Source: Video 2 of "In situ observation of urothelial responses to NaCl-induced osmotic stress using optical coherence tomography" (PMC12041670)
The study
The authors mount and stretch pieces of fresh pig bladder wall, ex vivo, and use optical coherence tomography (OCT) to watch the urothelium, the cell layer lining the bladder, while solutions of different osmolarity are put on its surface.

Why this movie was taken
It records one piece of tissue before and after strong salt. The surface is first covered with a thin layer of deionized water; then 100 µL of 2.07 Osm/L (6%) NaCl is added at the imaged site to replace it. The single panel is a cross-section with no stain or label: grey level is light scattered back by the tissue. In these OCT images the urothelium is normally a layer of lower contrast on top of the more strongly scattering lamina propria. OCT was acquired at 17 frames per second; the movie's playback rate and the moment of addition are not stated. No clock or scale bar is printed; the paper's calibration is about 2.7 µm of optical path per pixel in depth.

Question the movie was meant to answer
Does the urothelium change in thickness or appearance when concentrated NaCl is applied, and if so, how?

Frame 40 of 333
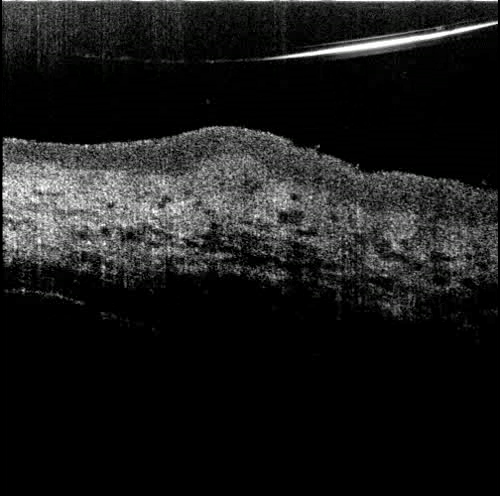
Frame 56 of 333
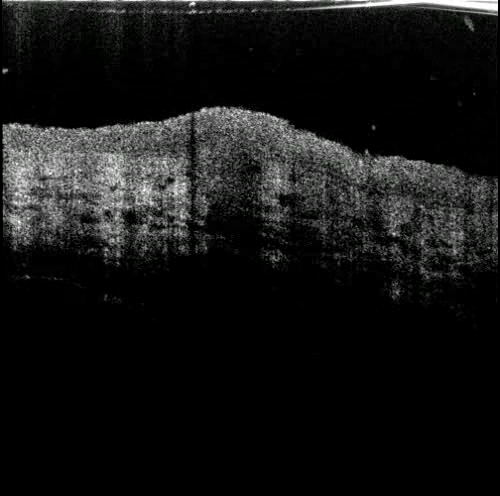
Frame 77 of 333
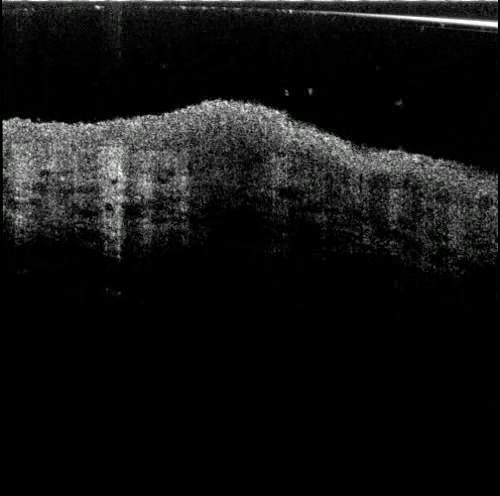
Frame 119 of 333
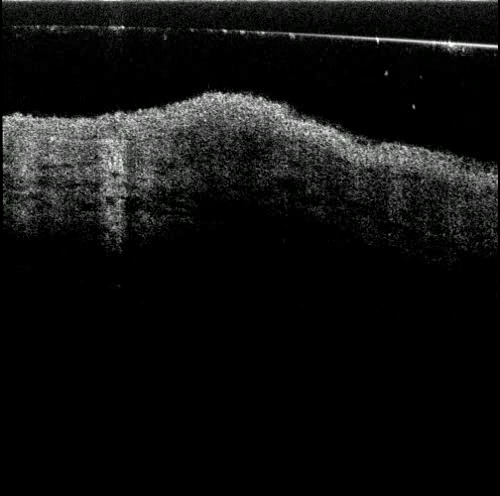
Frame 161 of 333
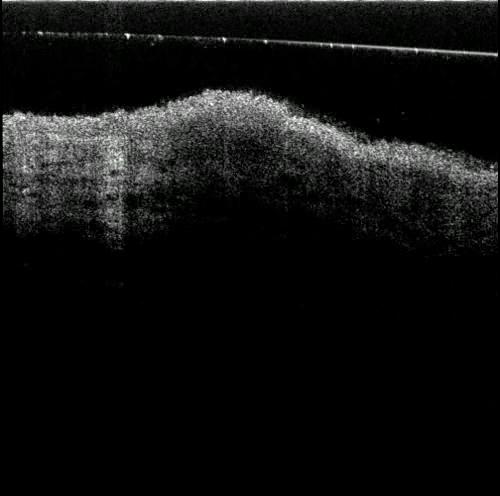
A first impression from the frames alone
Scattering reverses long before the epithelium measurably thins. Frames: the epithelium goes from the dimmer to the matching or brighter layer between about frames 44 and 77, and most of this is over by about 119. Its base stays at nearly the starting depth then and rises only later, by about a fifth in the clearest strip by 287. Knowledge: if water loss across the layer alone concentrated the cytoplasm, the water removed should shorten optical path at the same time. Inference: early brightening may need something besides bulk shrinkage: protein or chromatin condensation, loss of water only from the top cells, or cells shrinking sideways so that saline-filled clefts open at constant layer height. Later thinning would then be a second step, such as surface-cell loss or collapse. A small early thinning could be hidden by the few-pixel resolution.

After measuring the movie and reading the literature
Salted bladder lining brightens before most thinning
In one piece of pig bladder under strong salt, the lining brightened on screen ahead of most of its thinning in 7 of 8 neighbouring column blocks, but how large that lead is depends on the starting point chosen and on an unknown display scale.

The bladder lining is normally the dim layer above a bright lamina propria. Strong salt brightens it, which the paper explains by shrinkage and dense packing and its supplement by compression. The first reader saw brightening well before thinning.

The decisive mechanism tests, a non-salt solute, fixed tissue, dyes and raw linear data, cannot be run here, and there is one salt specimen. What can be tested is order.

I flattened frames on the tissue surface and tracked the epithelial base and dark structures deep in the lamina propria, which stay readable when base contrast fails. From frame 44, brightness reaches half of its change before thinning does in 7 of 8 column blocks; the medians are frames 68 and 140. At frame 76 brightening is 61% done and thinning 12% in the bootstrap. A 2-3 px shrinkage in that interval would have been seen. So the displayed order is there.

Its size is fragile. The epithelium dimmed when the fluid arrived, so some early brightening is recovery. Against the pre-salt baseline the figures become 50% and 24%, with brightening ahead in 6 of 8 blocks, and 0.7-1.7 px of thinning is already present in 7 of 8. If the display is logarithmic over 40 dB, an assumption, the lead shrinks to 31% against 16%; with both changes it is 27% against 24%, no real lead. In the clearest block brightening does not lead from the pre-salt baseline. Reversal of layer order occurs early in 3 of 4 strips, not in the clearest one, and is partly shadowing of the lamina propria. The sharp reversal and the sharp thinning therefore come from different columns.

The DI-water movie thickens without reversing contrast, so fluid arrival alone does not explain the salt effect. Middle depths brighten at about the same time as shallower ones, against loss from top cells only, though the deepest part may lag.

I now favour a single osmotic process whose scattering is a steep or saturating function of water loss, over two separate steps such as cleft opening followed by collapse. Surface-cell loss is known at this dose from the paper's histology and SEM, but clefts and condensation are untested here.

The paper shows both endpoints (Fig. 3) and endpoint thickness (Fig. 4), but no time course. In the mouse lens hypertonic NaCl raises OCT backscatter 28.8% without considerable thickness change. What remains new is modest: a displayed-brightness lead in one urothelial specimen that calls for raw linear data before a second mechanism is proposed.

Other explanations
1. Two steps, about 30%: fast cell shrinkage sideways, or fluid-filled clefts, at near-constant layer height, then collapse and surface loss. For: screen-scale lead in 7 of 8 blocks; middle depths (12-16 px) reach half-brightness at about frames 50-65, near the 8 px depth (54-58); the tissue is clamped; late debris; surface loss in the paper's histology. Against: no OCT evidence of clefts; saline in clefts should slightly reduce index mismatch (established knowledge); points (a)-(e) of the observation.
2. Protein, chromatin or organelle condensation, about 15%. For: hypertonic NaCl raises lens backscatter without considerable lens thickness change. Speckle similarity over 5 frames goes 0.63 before, 0.32 at frames 45-52, 0.81 at 201-215; but lamina propria also drops 0.97 to 0.77, so motion contributes. No marker.
3. Optical, display or tracking artefact as the main source of the lead, about 15%. For: dimming and depth change at fluid arrival, surface threshold moving outward as the layer brightens, possible multiple-scattering delay, unknown display scale. Against: lamina propria in x 102-122 stays 150-160 over frames 41-119 while epithelium rises 80 to 125; DI-water control does not reverse.
4. Top cells only losing water: disfavoured by the depth half-times, though at 20 px depth the end half-times were late (133-154) in the two leftmost strips, so the deepest part may lag.

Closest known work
Nearest beyond the source: PMC4605377 (opened in passages), OCT of mouse eye under hypertonic NaCl: lens backscatter +28.8% with no considerable lens thickness change, spreading from the surface. What is left as new: in urothelium, a displayed-brightness lead over most of a later thinning, in 1 specimen.
PMC12041670 (opened, source): both endpoints, not their order.
PMC2850905 (opened in passages): in cultured neurons backscatter falls as cells shrink in mild hyperosmotic medium; opposite sign.
PMC8363479 (opened in passages): same group, speckle motion in water-treated urothelium; the passages read show no salt time course.
PMC12949945, PMC12950897 (opened): comment and reply, no order of events.

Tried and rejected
Maximum-gradient base finding failed when contrast vanished; template tracking replaced it. Base tracking in x 125-165 jumps 5-6 px and was not relied on; block-level base tracking also proved poor. Dome and right side (x above 180) left out because shadow hides the base. My earlier statement that the lead is robust was narrowed after per-block, pre-salt-baseline and log-display tests. Speckle stabilisation measured but not claimed. No duplicate frames in the main movie. Literature searches found no earlier report of this order in urothelium.

